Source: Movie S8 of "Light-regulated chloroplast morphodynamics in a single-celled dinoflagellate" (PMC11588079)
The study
The authors expose the nonmotile, crescent-shaped marine dinoflagellate Pyrocystis lunula, about 100 µm long and enclosed in a stiff cell wall, to different light conditions and use live microscopy to study its chloroplasts.

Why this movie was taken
It is one of the local-stimulation experiments, in which a low-power 488 nm blue laser (3.25 mW/cm²) lights only a 6.8 × 6.8 µm region. Here the region is at the cell periphery (white box). Single panel, one cell, no added dye: the signal is chloroplast autofluorescence, excited at 637 nm and shown in a red-to-yellow colour scale (brighter means more signal). The cell wall is not labelled. Confocal z-stacks had 80 to 100 steps of 0.5 µm and took 45 to 60 s each; the frames are probably projections of these, but this is not stated. Peripheral stimulation time is given as 7.8 s, without saying exactly how it was repeated. The printed clock runs from 0.0 to 14.7 min over 15 frames. Scale bar 20 µm.

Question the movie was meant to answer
When only a small peripheral region is lit, does the chloroplast distribution change, and if so, where in the cell and when?

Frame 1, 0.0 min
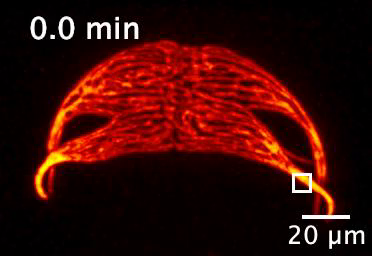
This Pyrocystis lunula cell carries its chloroplasts as a reticulate network of thin strands, seen here by the autofluorescence of their own chlorophyll. In this species, strong light is known to make the network retract toward the cell centre, limiting light absorption and photodamage, whereas dim light favours spreading. The stiff wall fixes the cell's outline, so the plastids must rearrange inside it, probably along cytoskeletal tracks in cytoplasm surrounding large vacuolar spaces.

The network is now extended. Roughly parallel strands run from a mid-cell zone, where they become more tangled, out to both horns. Two chloroplast-free openings, one toward each horn, are probably vacuole, and the plastids pass around them as converging bundles. Signal is strongest where the bundles narrow into the horns, most likely because strands are packed or overlap there, though a projected stack cannot separate this from more chlorophyll per strand.

The blue spot targets one such bundle at the base of a horn, and chloroplasts cross it. The test is whether plastids respond only where lit, or whether a signal or mechanical pull reaches the rest of the network. The unlit opposite horn serves as an internal comparison. No response can be judged yet.

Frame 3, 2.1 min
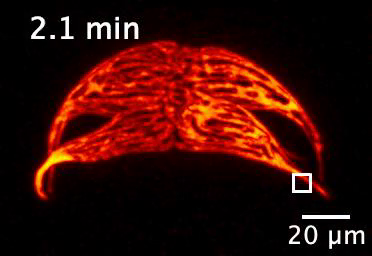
The chloroplast network is retracting from the stimulated horn toward mid-cell, and the response already extends well beyond the lit spot. It opens with brightening more than movement: by 1.1 min the stimulated half gains about 16% in summed signal as strands thicken around the inner end of the vacuolar opening, while plastids still fill the horn. Losses near the horn are several times too small to supply this gain, so a higher fluorescence yield or tighter packing probably contributes. By 2.1 min the horn bundle has thinned and lost its distal end, and the outer bundle, which does not cross the spot, has also emptied toward its tip. Meanwhile strands closer to mid-cell, some roughly 50 µm away, have become thicker and brighter and have partly fused in appearance. Gain inward now comes with loss at the tip, which favours transport over bleaching.

The opposite half has begun to move too, but faintly. Between 1.1 and 2.1 min its plastids drift inward by 0.5–0.8 µm, about a third of the shift in the middle of the stimulated half, and signal passes from the horn toward mid-cell while the half's total stays constant. So the response weakens at mid-cell but does not stop there. Probably a signal spreads through the cell, or cytoskeletal pulling is transmitted along the connected strands; scattered blue light could contribute. The movie cannot yet separate these.

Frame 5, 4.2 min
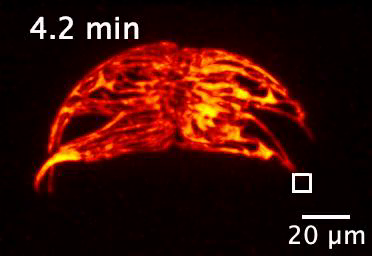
The stimulated half is now contracting strongly, and the opposite half's faint drift has grown into a visible contraction. In the stimulated horn, the tip of the inner bundle withdraws by nearly 20 µm, leaving the lit spot almost empty by 3.2 min and empty by 4.2 min. The outer bundle, which never crossed the spot, shortens by a similar distance. Closer to mid-cell, fine parallel strands gather into thick, bright clumps and the gaps between them widen, which fits plastids being bundled and drawn inward rather than bleached. Thin strands still bridge to the withdrawing tips, probably along cytoplasmic tracks beside the vacuole.

In the unlit half, gaps open among the strands from 3.2 min and the strands coarsen, as plastids drift inward at about 1 µm/min against 2–3.5 µm/min on the stimulated side. The end of the unlit horn's hook fades over the same two minutes and has lost most of its signal by 4.2 min. It is the part of the network farthest from the spot, yet it empties among the first, so the response does not simply creep outward from mid-cell. A spreading signal or pull through the connected network could explain the weaker response; scattered blue light or the imaging light could also contribute.

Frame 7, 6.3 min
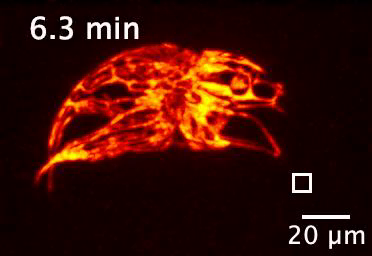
Contraction continues although no plastid has lain in the lit spot since 4.2 min, so the plastids there need not keep absorbing blue light to sustain it. A lasting signal, a photoreceptor outside the plastids or scattered light could drive it.

In the stimulated half, the thick inner-edge clump moves roughly 18 µm toward mid-cell, about 8 µm/min, and merges with neighbouring masses. The thin inner-bundle tip withdraws only about half as far, leaving two nearly straight strands that meet at a point. Plastid material is probably draining inward along strands still held near the wall, perhaps under tension. The outer bundle shortens comparably to the clump, and its strands now frame rounded gaps, probably vacuole.

The unlit half keeps contracting through the whole interval, at its fastest so far but still under half the stimulated side's speed. By 5.2 min its strands have coarsened and its gaps widened, and by 6.3 min signal has built up within about 20 µm of mid-cell. The hook's end is almost empty, while the rest of the horn stays filled but thinner. Material therefore leaves the horn and gathers beside mid-cell, as on the stimulated side. The boundary between the halves stays in place while both converge on it, which argues against the stimulated half simply dragging the whole network toward itself. Imaging light remains an alternative for this weaker response.

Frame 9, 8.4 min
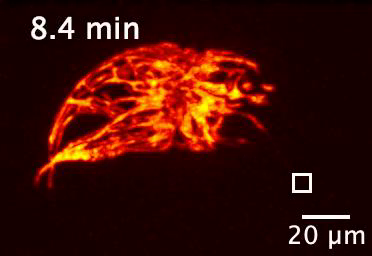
The stimulated half is now clearing its trailing strands, while the main plastid mass advances more slowly: its inner edge moves only about 6 µm in two minutes, against roughly 18 µm in the previous interval. The two strands that met at a point separate by 7.4 min. One fades to a faint remnant with a small bead, while the other's end withdraws about 6 µm per minute. It shows no visible recoil, which weakens my earlier suggestion of tension, although a fast recoil could be missed between stacks. Motor-driven transport along a cytoplasmic track is plausible.

In the outer bundle, the strands around the distal gap collapse into a beaded cluster, then appear as separate lumps. Plastid material probably rounds up as its thin links drain or break, though links could persist below detection.

The unlit half gains about 10% more signal beside mid-cell, but its inward drift dies away and its gaps stop widening after 7.4 min, with the horn still filled. It comes to rest while the stimulated half is still clearing, so clearance remains strongly biased toward the stimulated side. The stimulated half's summed signal falls by about a fifth while the unlit half's does not fall, so general bleaching by the imaging light is unlikely. Plastids stacked in depth and hidden in a projection, or local quenching, would fit better.

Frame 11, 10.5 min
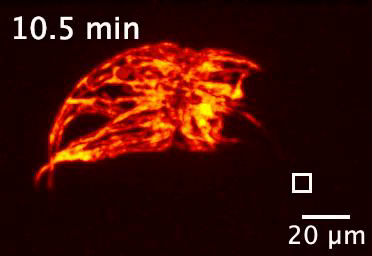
The main rearrangement is approaching a plateau: the stimulated half is clearing its last outlying plastid pieces while the condensed mass and the outer bundle's tip stay almost in place. The ring-shaped piece nearest the mass vanishes by 9.5 min as the adjacent clump becomes fuller, which suggests that it was absorbed. The two remaining lumps drift inward by only 1–2 µm, then are gone by 10.5 min. Rapid recovery along fine tracks is plausible, since roughly 9 µm in a minute would suffice, but the clump does not visibly enlarge then, so fusion is not shown. Selective bleaching seems unlikely, because nearby strands keep their signal.

The isolated inner strand now creeps inward by only about 2 µm over the whole interval, so its retraction has slowed too. The unlit half barely changes and its horn remains filled. Continued imaging has therefore not driven equal clearance, supporting a response biased toward the stimulated side. Slowing could reflect crowding at mid-cell, a weakening signal or light adaptation.

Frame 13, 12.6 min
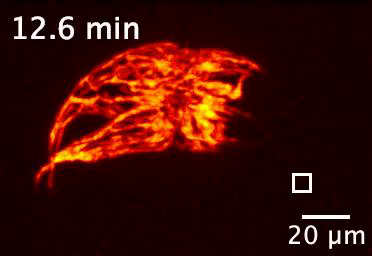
The bulk rearrangement is holding its plateau, and the stimulated half is drawing in its last long protruding strand. That isolated inner strand withdraws about 6 µm, with slightly more of the movement after 11.6 min, and dims to a faint stub by 12.6 min; the trace beyond its tip also disappears. So the slowing I noted earlier was temporary for this strand. Stop-and-go transport on a cytoplasmic track would fit, while its dimming could mean that plastid material drains into the mass or that its fluorescence falls.

The outer-bundle tip and the edge of the main mass barely move. Within the mass, the brightest compact clump resolves into finger-like strands, so the plastids still shift locally without net spreading back. The chloroplast-poor centre between the halves, about 7 µm wide, is unchanged. It has stood out since both halves condensed around it, because its surroundings brightened and not because it emptied; it is possibly the nucleus or perinuclear cytoplasm.

The unlit horn stays filled, so the cell retains its asymmetry, and no recovery of the emptied horn is visible.

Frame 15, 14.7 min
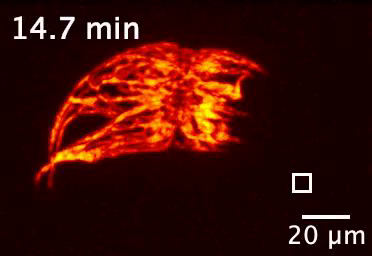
The network has settled into a lopsided, contracted state, and only fine remodelling continues. In the stimulated half, the remnant of the inner strand withdraws only 1–2 µm more. The main mass loosens slightly instead: its inner margin brightens and bulges outward by about 2 µm, and the outer bundle's tip creeps about 1 µm toward the emptied horn, too little to call recovery. Contraction has probably reached a balance, through crowding around mid-cell, light adaptation or a fading signal.

In the unlit half, strands shift and re-form their links around persistent gaps, but the bundles still reach the horn. The plastids therefore remain mobile, so the plateau is not a general arrest of movement.

Over the whole movie, retraction begins in the stimulated half within about 2 min and involves bundles that never crossed the spot. The other half follows within about a minute, but moves at under half the speed and stops by about 8 min. This fits a signal or pull that reaches the whole cell but acts less strongly beyond mid-cell. Imaging light alone is an unlikely driver, since the unlit half then holds still under continued imaging, though without an unstimulated control it and scattered blue light remain possible contributors.

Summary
Pyrocystis lunula carries its chloroplasts as a strand network that can retract toward mid-cell, which in strong light is known to limit absorption and photodamage. At 0.0 min the network fills both horns, with two openings that are probably vacuole. Strands in the stimulated half thicken and brighten by 1.1 min, before much has left the horn, so a change in fluorescence yield or packing probably contributes. Its horn is emptying by 2.1 min, when the unlit half also begins a weak inward drift. By 4.2 min the lit spot holds no plastids, fine strands have gathered into clumps, and the outer bundle, which never crossed the spot, has shortened too. The unlit half contracts over the same minutes at under half the speed: gaps open from 3.2 min, its hook's end empties, signal gathers beside mid-cell, and it comes to rest by about 8.4 min. Between 7.4 and 10.5 min the stimulated half clears its trailing strands and isolated pieces, and bulk movement then nearly stops. At 14.7 min the outer bundle's tip lies more than 60 µm from its starting point, while the unlit horn has lost only its end. Early inward gain accompanying peripheral loss favours transport, probably cytoskeletal, over bleaching. The stimulated half's later loss of about a third of its starting signal, while the unlit half keeps its own, probably reflects stacking in the projection or quenching.

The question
Yes, the distribution changes, well beyond the lit spot. The movie answers where and when clearly for this cell, but why only partly. The stimulated half responds first (1.1–2.1 min), including strands roughly 50 µm away and the outer bundle. The unlit half follows within about a minute, moving by 2.1 min and visibly coarser by 4.2–5.2 min, but it contracts far less. The frames at 10.5 and 14.7 min show a stable asymmetry, with one horn empty and the other still occupied. This bias ties the response to the stimulated side. In the paper's companion movies, a spot at mid-cell (Movie S10) clears both halves into a compact ball, and a second peripheral spot (Movie S9) clears the half that was left, so the position of the light sets which half empties fully. With one cell and no unstimulated control, a spreading signal, mechanical pull and scattered blue light cannot be separated; imaging light is a less likely driver, because the unlit half holds still under it from about 8.4 min.

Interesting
1. The two halves start within about a minute of each other but at different strength, and the difference falls at mid-cell, beside a plastid-poor centre. Both converge on a boundary that does not shift, and the far hook, the part most distant from the spot, empties among the first. Perinuclear cytoplasm could weaken a signal or anchor the strands. The difference in speed is well supported here; the cause is a guess. Nuclear staining, faster imaging of the first two minutes and laser cutting of strands beside the centre would test this.

2. Isolated plastid lumps vanish within about a minute (9.5–10.5 min) while neighbouring strands keep their signal. They may travel along fine tracks or lose fluorescence. The disappearance is clear, but its mechanism is uncertain. Faster imaging with fluorescence-lifetime measurement, a membrane dye and actin or microtubule inhibitors would help to distinguish these.

3. Contraction continues after the spot empties, then plateaus without the horn refilling, while strands still remodel locally. This could mean a lasting signal that later balances against crowding or adaptation. I am confident of the sequence, not of its cause. Stopping the blue light at different times and following recovery in darkness, with matched imaging-only cells, would test it.

